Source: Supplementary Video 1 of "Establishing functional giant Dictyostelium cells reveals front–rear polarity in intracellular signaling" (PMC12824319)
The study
The authors enlarge cells of the social amoeba Dictyostelium discoideum by partly blocking cytokinesis, using the myosin II inhibitor blebbistatin (10 µM) plus shaking suspension culture. This gives multinucleated giant cells mixed with normal-sized ones. They then image signalling in living cells. Starved Dictyostelium cells use extracellular cAMP as a chemoattractant.

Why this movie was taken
It compares giant and normal-sized cells in the same field. Wild-type AX2 cells express Flamindo2, a fluorescent cAMP probe that gets dimmer when cytosolic cAMP rises. One panel, pseudocolour from dark blue (low) through green and yellow to white (high); the colour scale is not given, but the dark background suggests that brightness is not inverted. Cells were plated on glass and, by the general protocol, starved in buffer without blebbistatin for more than 7 h. The printed clock runs from 00:00 to 30:00, read as min:s, over 361 frames (about 5 s apart). Scale bar 100 µm.

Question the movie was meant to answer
How do the probe signal and the positions of giant and normal-sized cells change over time, and do the two sizes of cell behave alike or differently?

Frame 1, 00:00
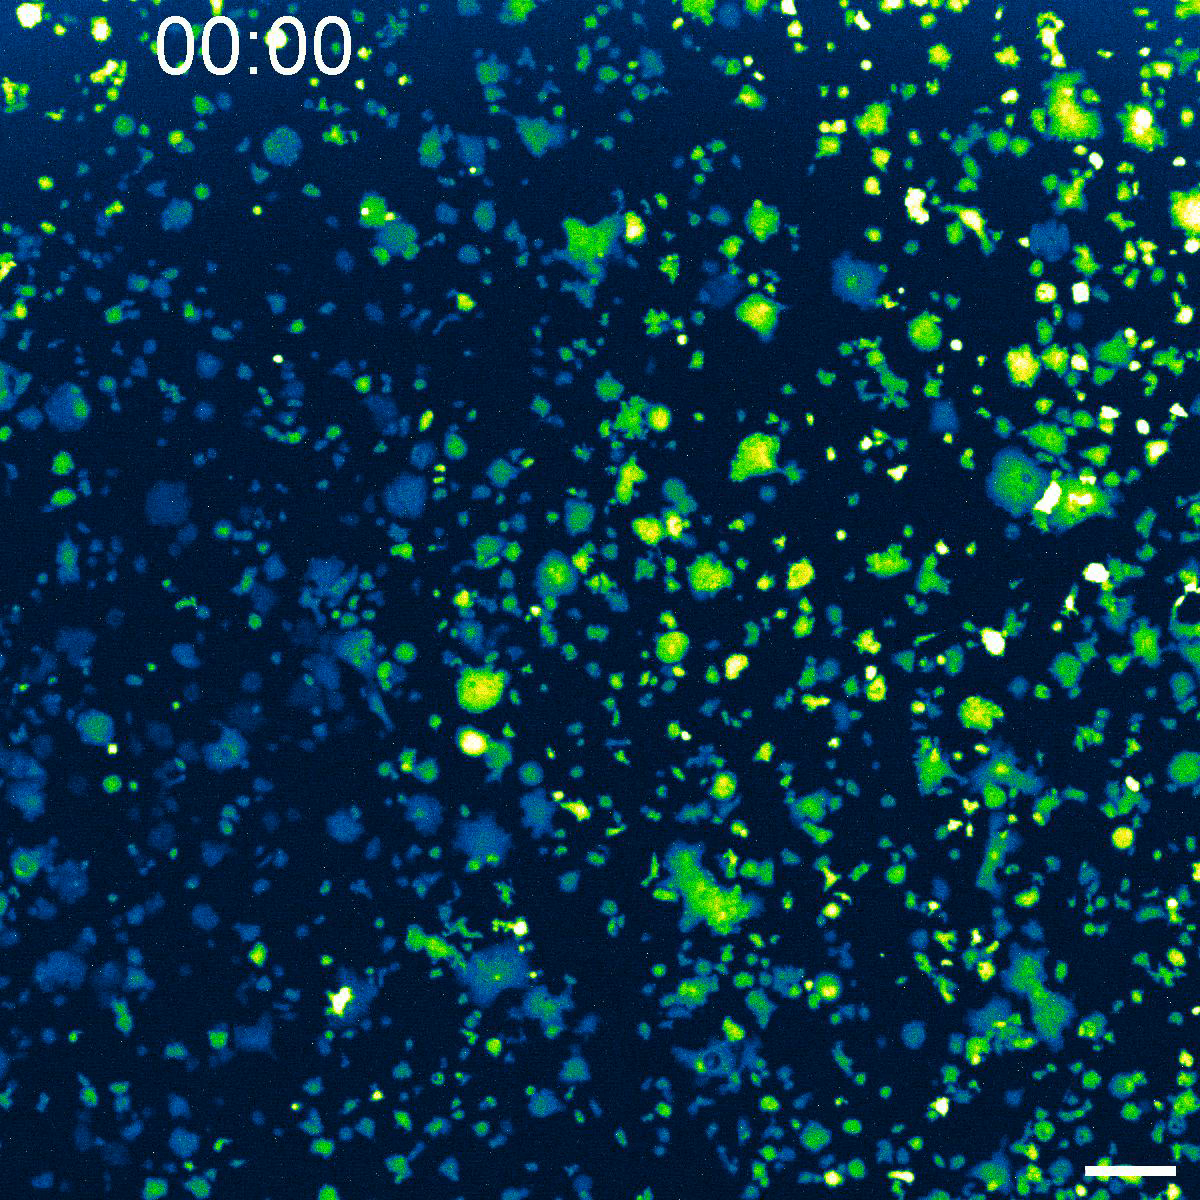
Starved Dictyostelium cells form an excitable signalling sheet. In earlier work, extracellular cAMP binds cAR1 receptors and activates adenylyl cyclase A; the cell makes a pulse of cAMP, secretes much of it to excite its neighbours, then adapts while phosphodiesterases clear the signal. The relay spreads as waves, about every 5–6 minutes in early aggregation on agar [PMC6345914], and cells crawl toward the source, eventually joining into streams. Flamindo2 reports the cytosolic pulse as transient dimming. The experiment asks whether a giant cell, with many nuclei in one large cytoplasm and less membrane per volume, can still join this relay and chemotax in step with normal-sized cells.

At the start, the population is mixed and dispersed: giants, mostly 40–60 µm across, lie among many cells of about 10–20 µm and a range of intermediates, with no streams or mounds. The largest bodies are bigger still, one lobed mass about 140 µm long. Many giants are spread, with lobed or angular margins, so they are probably adherent and extending protrusions. Cells of both sizes tend to be dimmer toward one side of the field and brighter toward the other. That could be a broad cAMP wave already raising cAMP in the dim region, but uneven illumination would look similar. Neighbours also differ severalfold, probably through probe expression and cell thickness, so only each cell's change over time can reveal its cAMP response.

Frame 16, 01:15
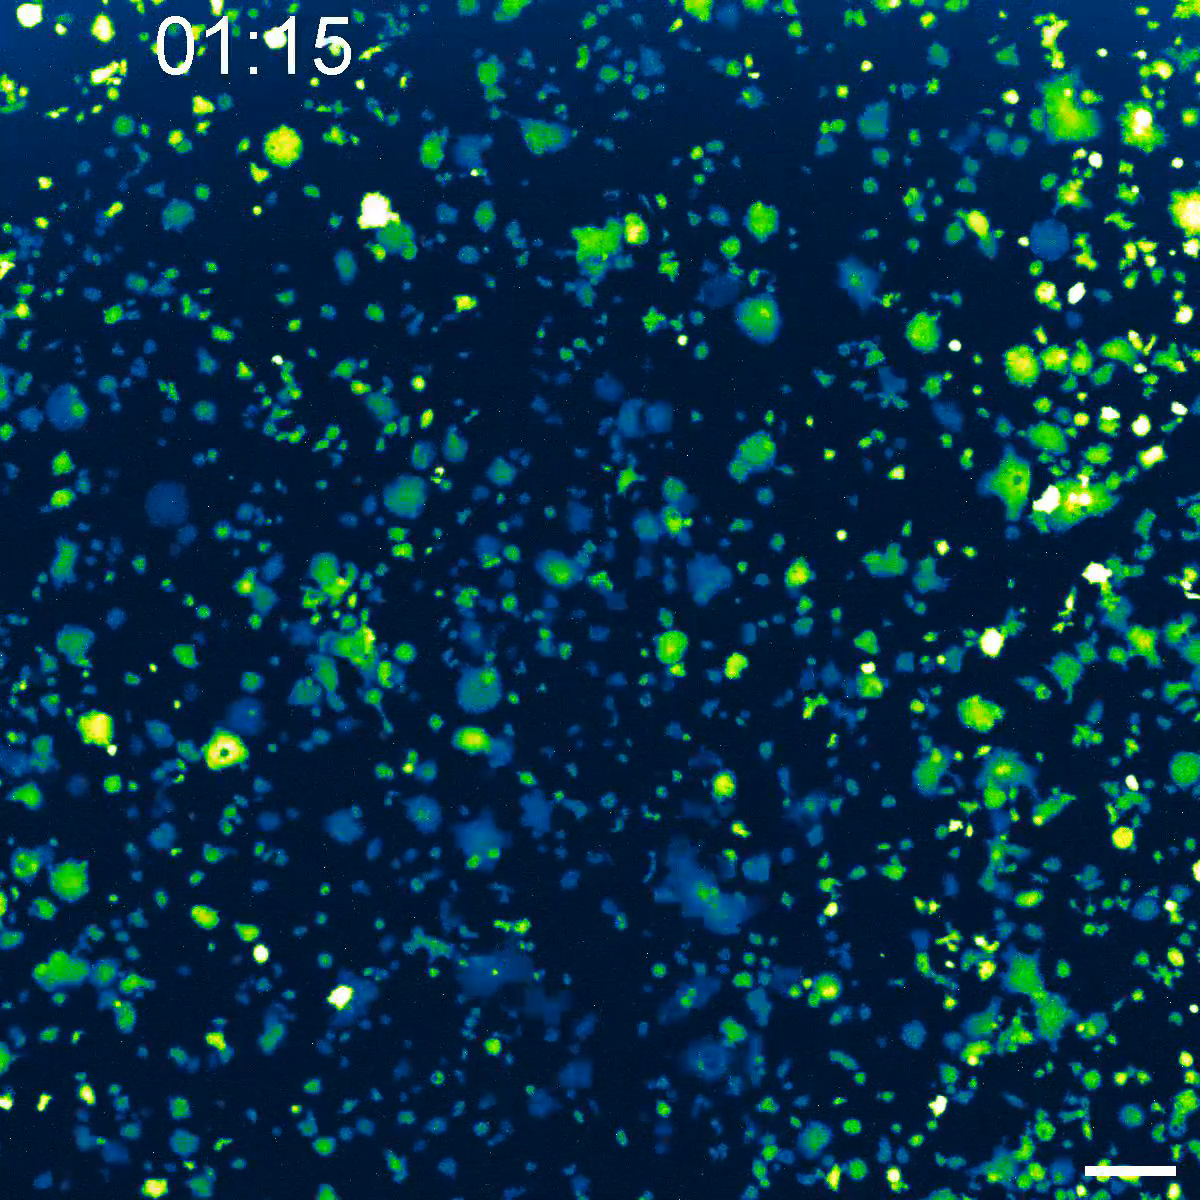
The cells are relaying a cAMP wave, and giants and normal-sized cells both take part. The Flamindo2-dim zone has moved across the population: cells on the initially dim side are regaining brightness while mid-field cells that began bright have dimmed, so the wave explains much of the gradient I left open at the start; fixed uneven illumination cannot. The cells ahead of it, at the far side, mostly remain bright.

One mid-field giant dims within about 25 s; others roughly 250 µm further along follow some 30–40 s later, giving a speed of about 400 µm/min, in the range known for relay waves. A large lobed giant loses signal first at the end facing the oncoming wave, then across its body, suggesting that adenylyl cyclase activation sweeps through one cytoplasm. Behind the front, giants and nearby small cells recover, probably through adaptation and cAMP removal. A few giants stay dim, perhaps from low probe expression or no response. Net migration is slight so far.

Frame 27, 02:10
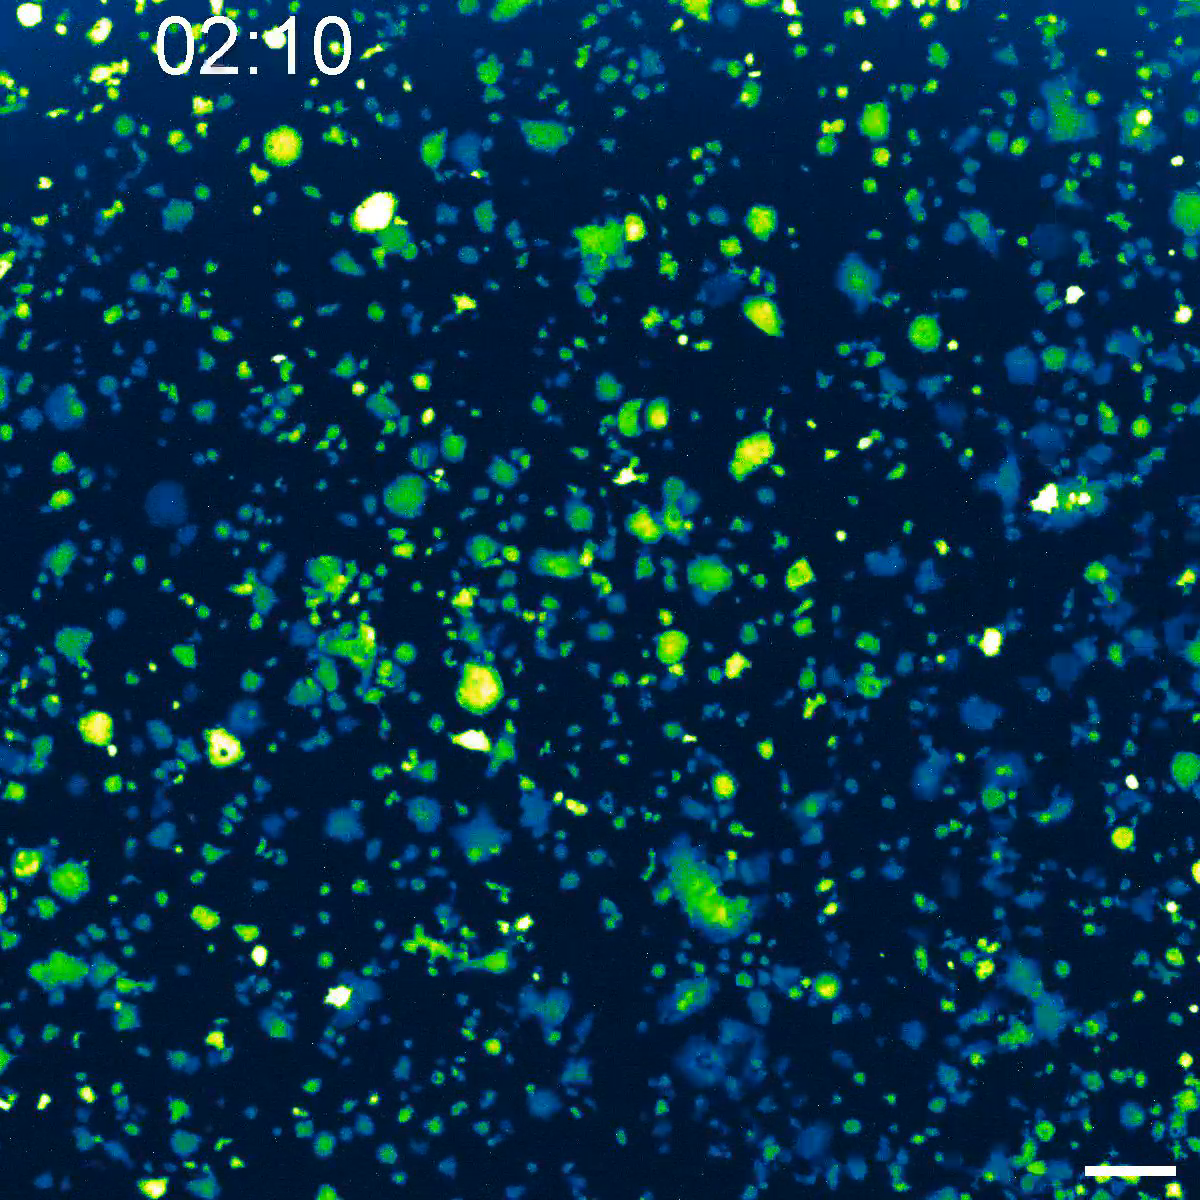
The relay wave is crossing the last bright cells on the far side, while the cells it has passed recover. A giant there loses most of its Flamindo2 signal between 01:15 and 01:35; cells just beyond it, smaller giants among them, dim by about 01:50–02:00, and one at the far margin does so around the same time. That order fits one wave travelling outward, with giants dimming at their place in the sequence.

Behind the wave, the large lobed giant regains its signal from about 01:35, and several mid-field giants brighten by 02:00, presumably as cyclase adapts and cAMP is secreted or degraded. One giant also becomes compact and tapered, its narrow end pointing away from the oncoming wave. That suggests contraction and polarisation, and the extra thickness probably adds to its brightness, so this isn't purely falling cAMP.

Participation is uneven in depth. One rounded giant stays fairly bright while cells around it become faint, but it too loses part of its signal, lowest at about 01:55 as the front passes, so it responds weakly or has plenty of probe and thickness to spare. Some very bright compact cells show no fall; they saturate the display, so a modest response would be hidden. Net migration remains small.

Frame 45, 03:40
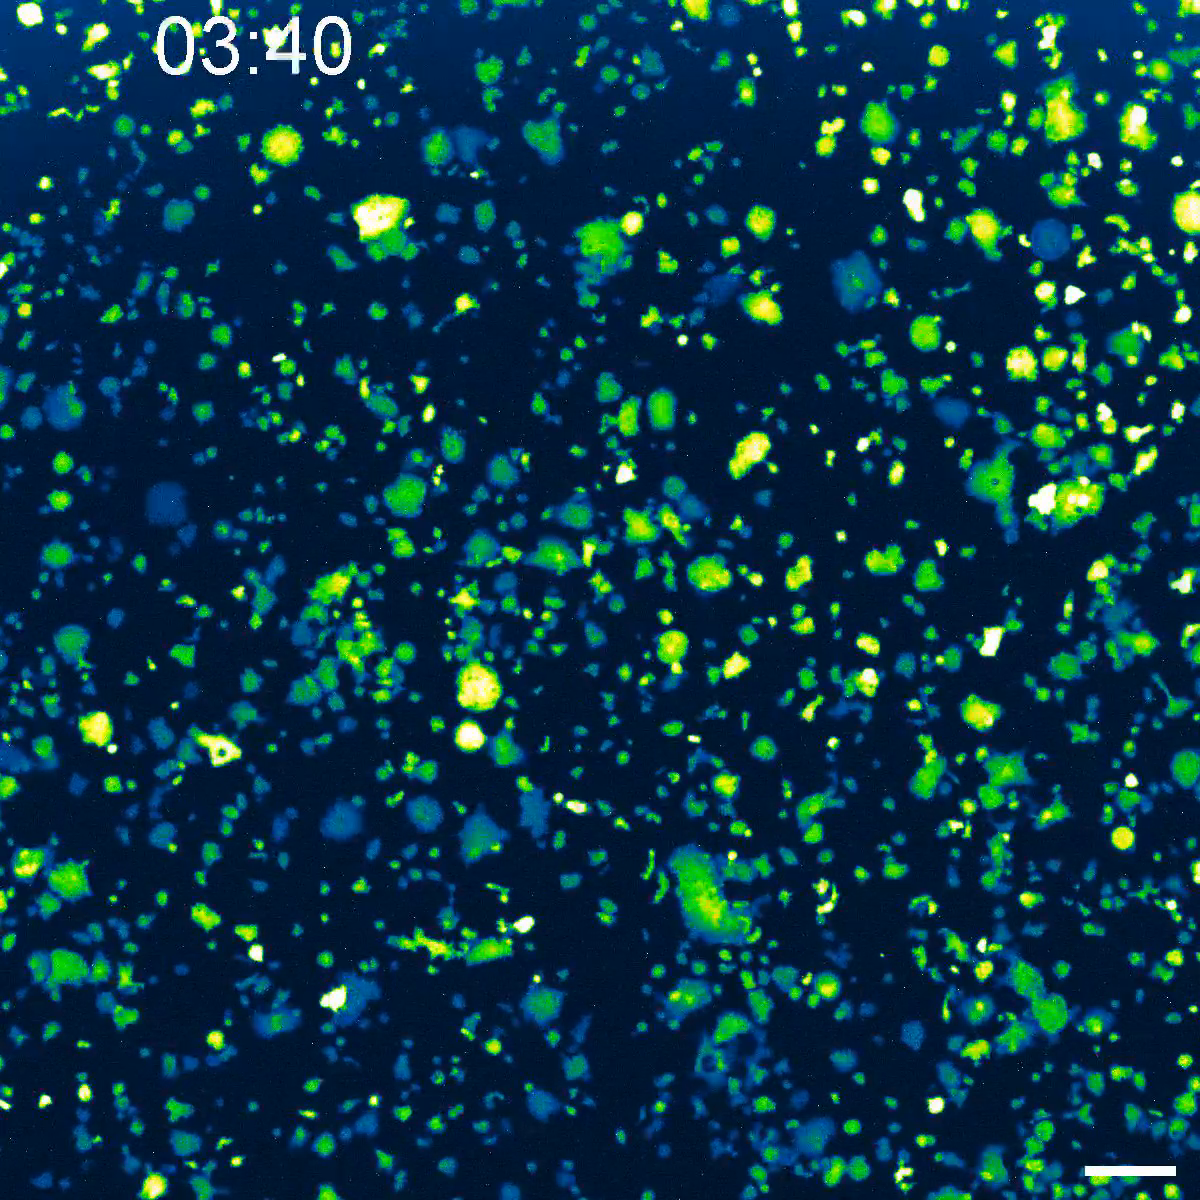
The far-side cells are ending their cAMP pulse, and normal-sized cells recover alongside the giants. The Flamindo2 signal returns in roughly the wave's order. A lobed far-side giant and one of two adjacent giants nearer mid-field brighten by 02:40. The other of that pair and a giant further out follow by 02:55, the latter switching from dim to very bright within about 15 s as its small neighbours brighten too. A patch of cells closer to the far margin stays dim past 03:10 and only partly recovers by 03:40. So a large cytoplasm doesn't obviously delay cAMP clearance, which probably combines cyclase adaptation with secretion and degradation.

A few giants differ: one becomes broader and dimmer while its neighbours brighten, perhaps by flattening, and a couple stay faint, so low probe level or weak response remains possible. Cells behind the wave show no clear second pulse, as expected if they are still refractory or awaiting the next signal. Some change shape, but net migration is small and no streams form.

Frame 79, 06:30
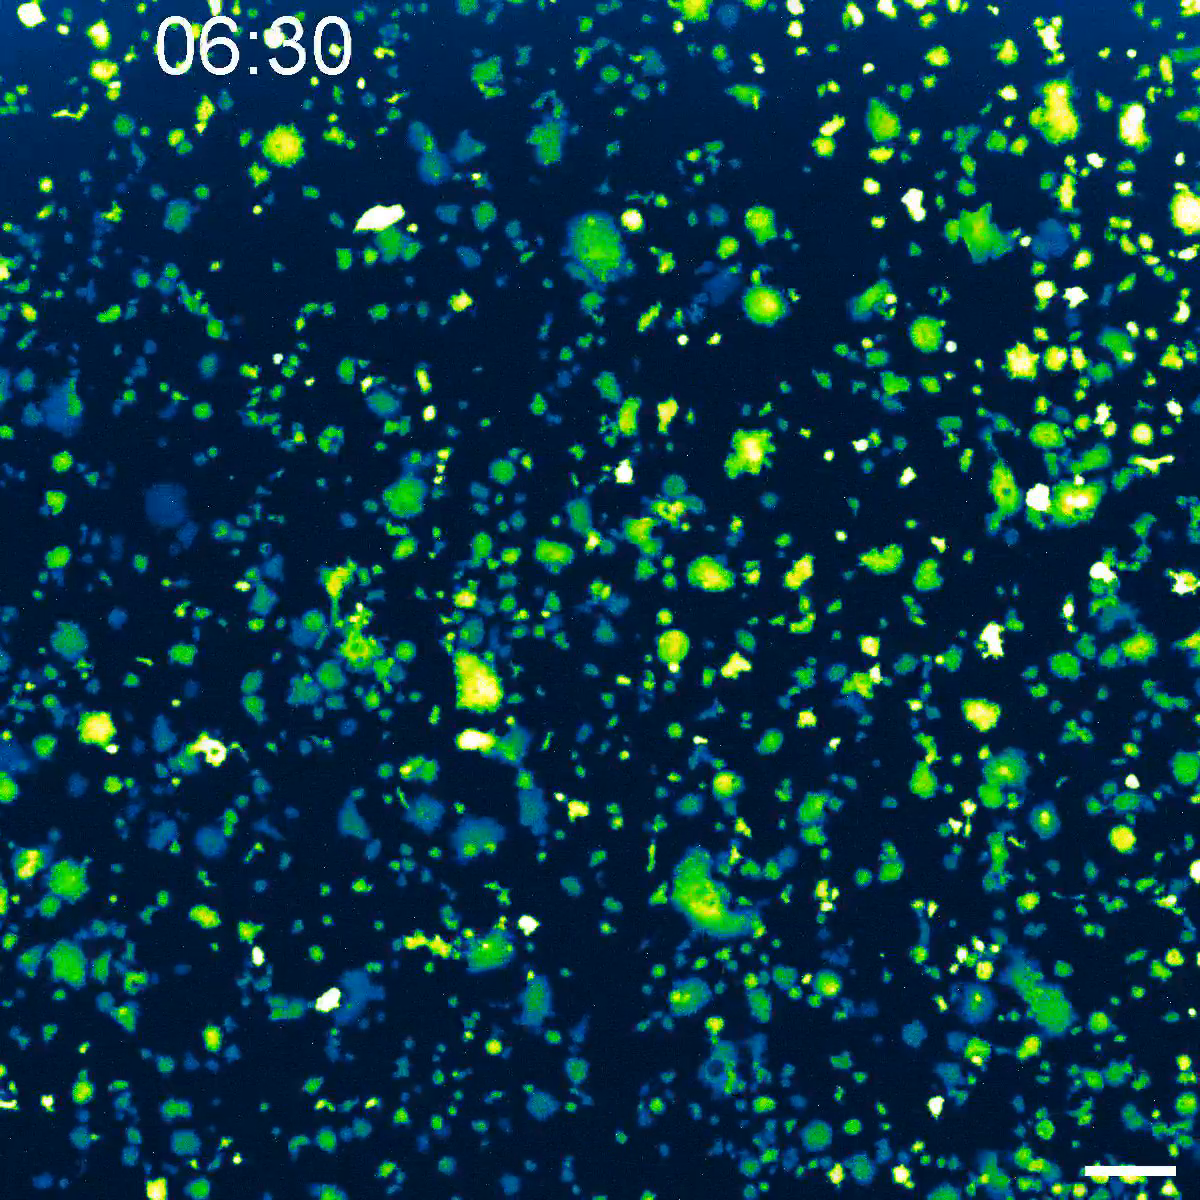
The population is quiet between cAMP waves: no new dimming front crosses giants or normal-sized cells, and most keep their recovered Flamindo2 signal. The middle of the field has now gone about five minutes without a second pulse, which fits receptors and cyclase resensitising, or simply no new signal arriving.

Giants meanwhile remodel individually, probably through actin-driven protrusion and actomyosin contraction. A broad, faint giant is replaced by a smaller, brighter body between 03:40 and 04:10, probably by contracting, since thicker cytoplasm holds more probe per area, though late cAMP recovery could contribute. One lobed giant draws into a bright spindle by 05:05, then rewidens by 06:30, while a compact giant nearby spreads, grows lobes and dims slightly. Because these changes differ between neighbours and do not travel, they look like shape effects rather than cAMP relay.

Cells of both sizes shift locally, but with no shared direction or streams, as expected without a passing gradient to orient them.

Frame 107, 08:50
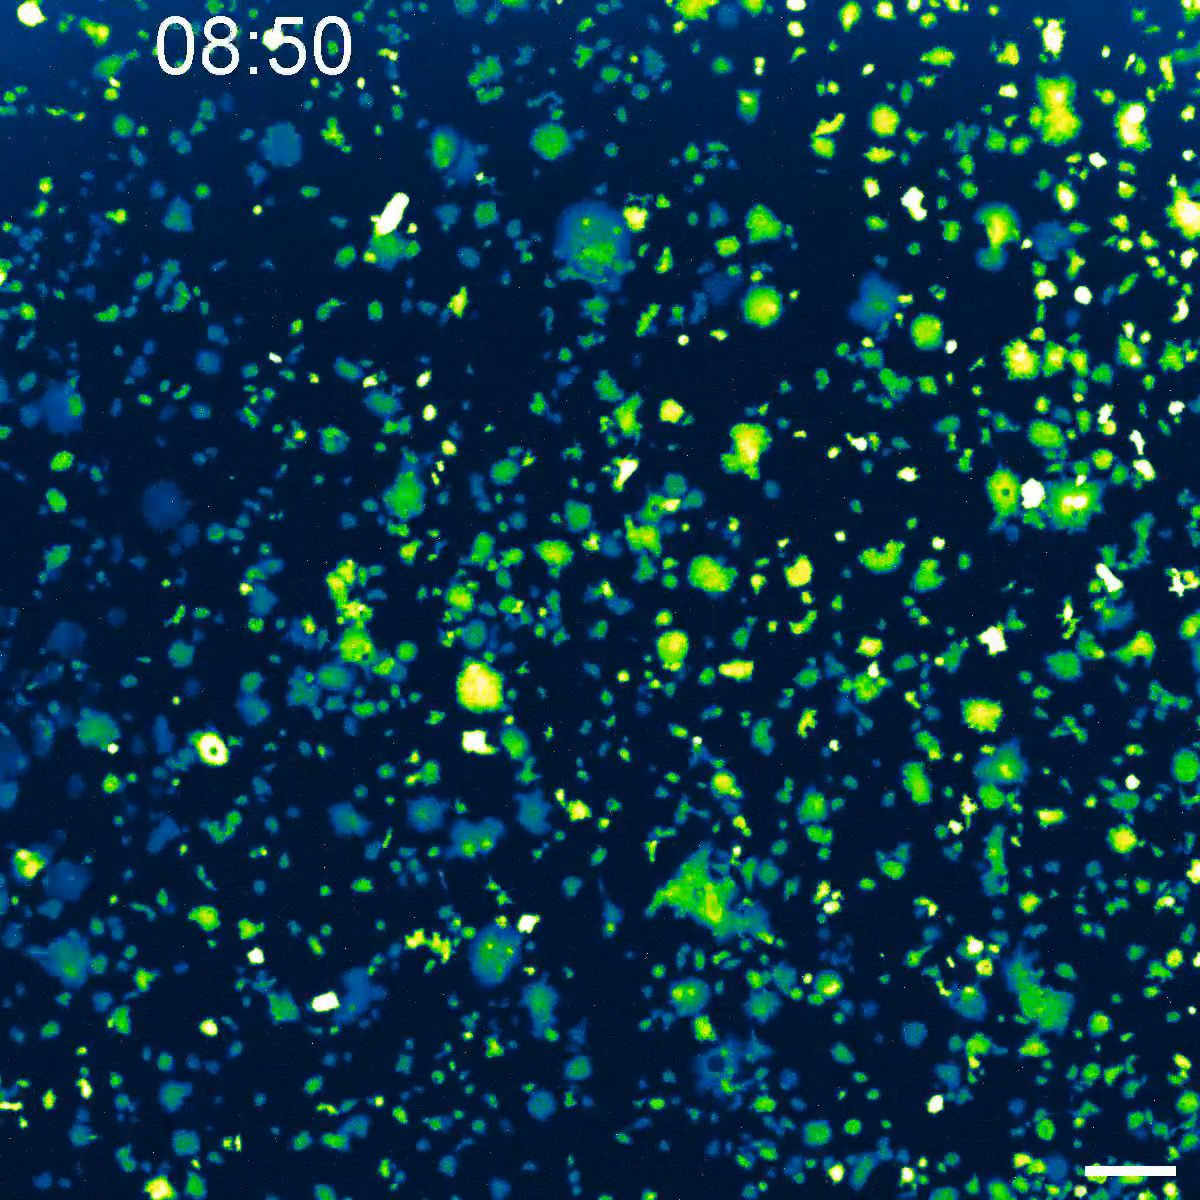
A second cAMP wave is entering from the side that was already dim at the start, ending the quiet phase. Normal-sized cells near that margin lose Flamindo2 signal together with the giants. Between 08:25 and 08:50 several giants there fall from bright to faint, mostly without shrinking or greatly spreading, so a cytosolic cAMP rise explains this better than flattening. Another giant, farther along the same side, is already dimming by 08:25, so the front is probably slanted or curved. Mid-field giants remain bright and presumably await the signal.

The first wave had already entered at 00:00; extending its course back to this margin puts the pulses a little over nine minutes apart. Responding again shows that these giants have regained excitability, presumably as cAR1 and the cyclase pathway resensitised. A compact bright cell beside the dimmed giants stays bright, perhaps unresponsive.

Elsewhere, one large giant gradually broadens and dims at its edges, and another does so on the far side, ahead of the wave; spreading probably explains both. Net migration remains small.

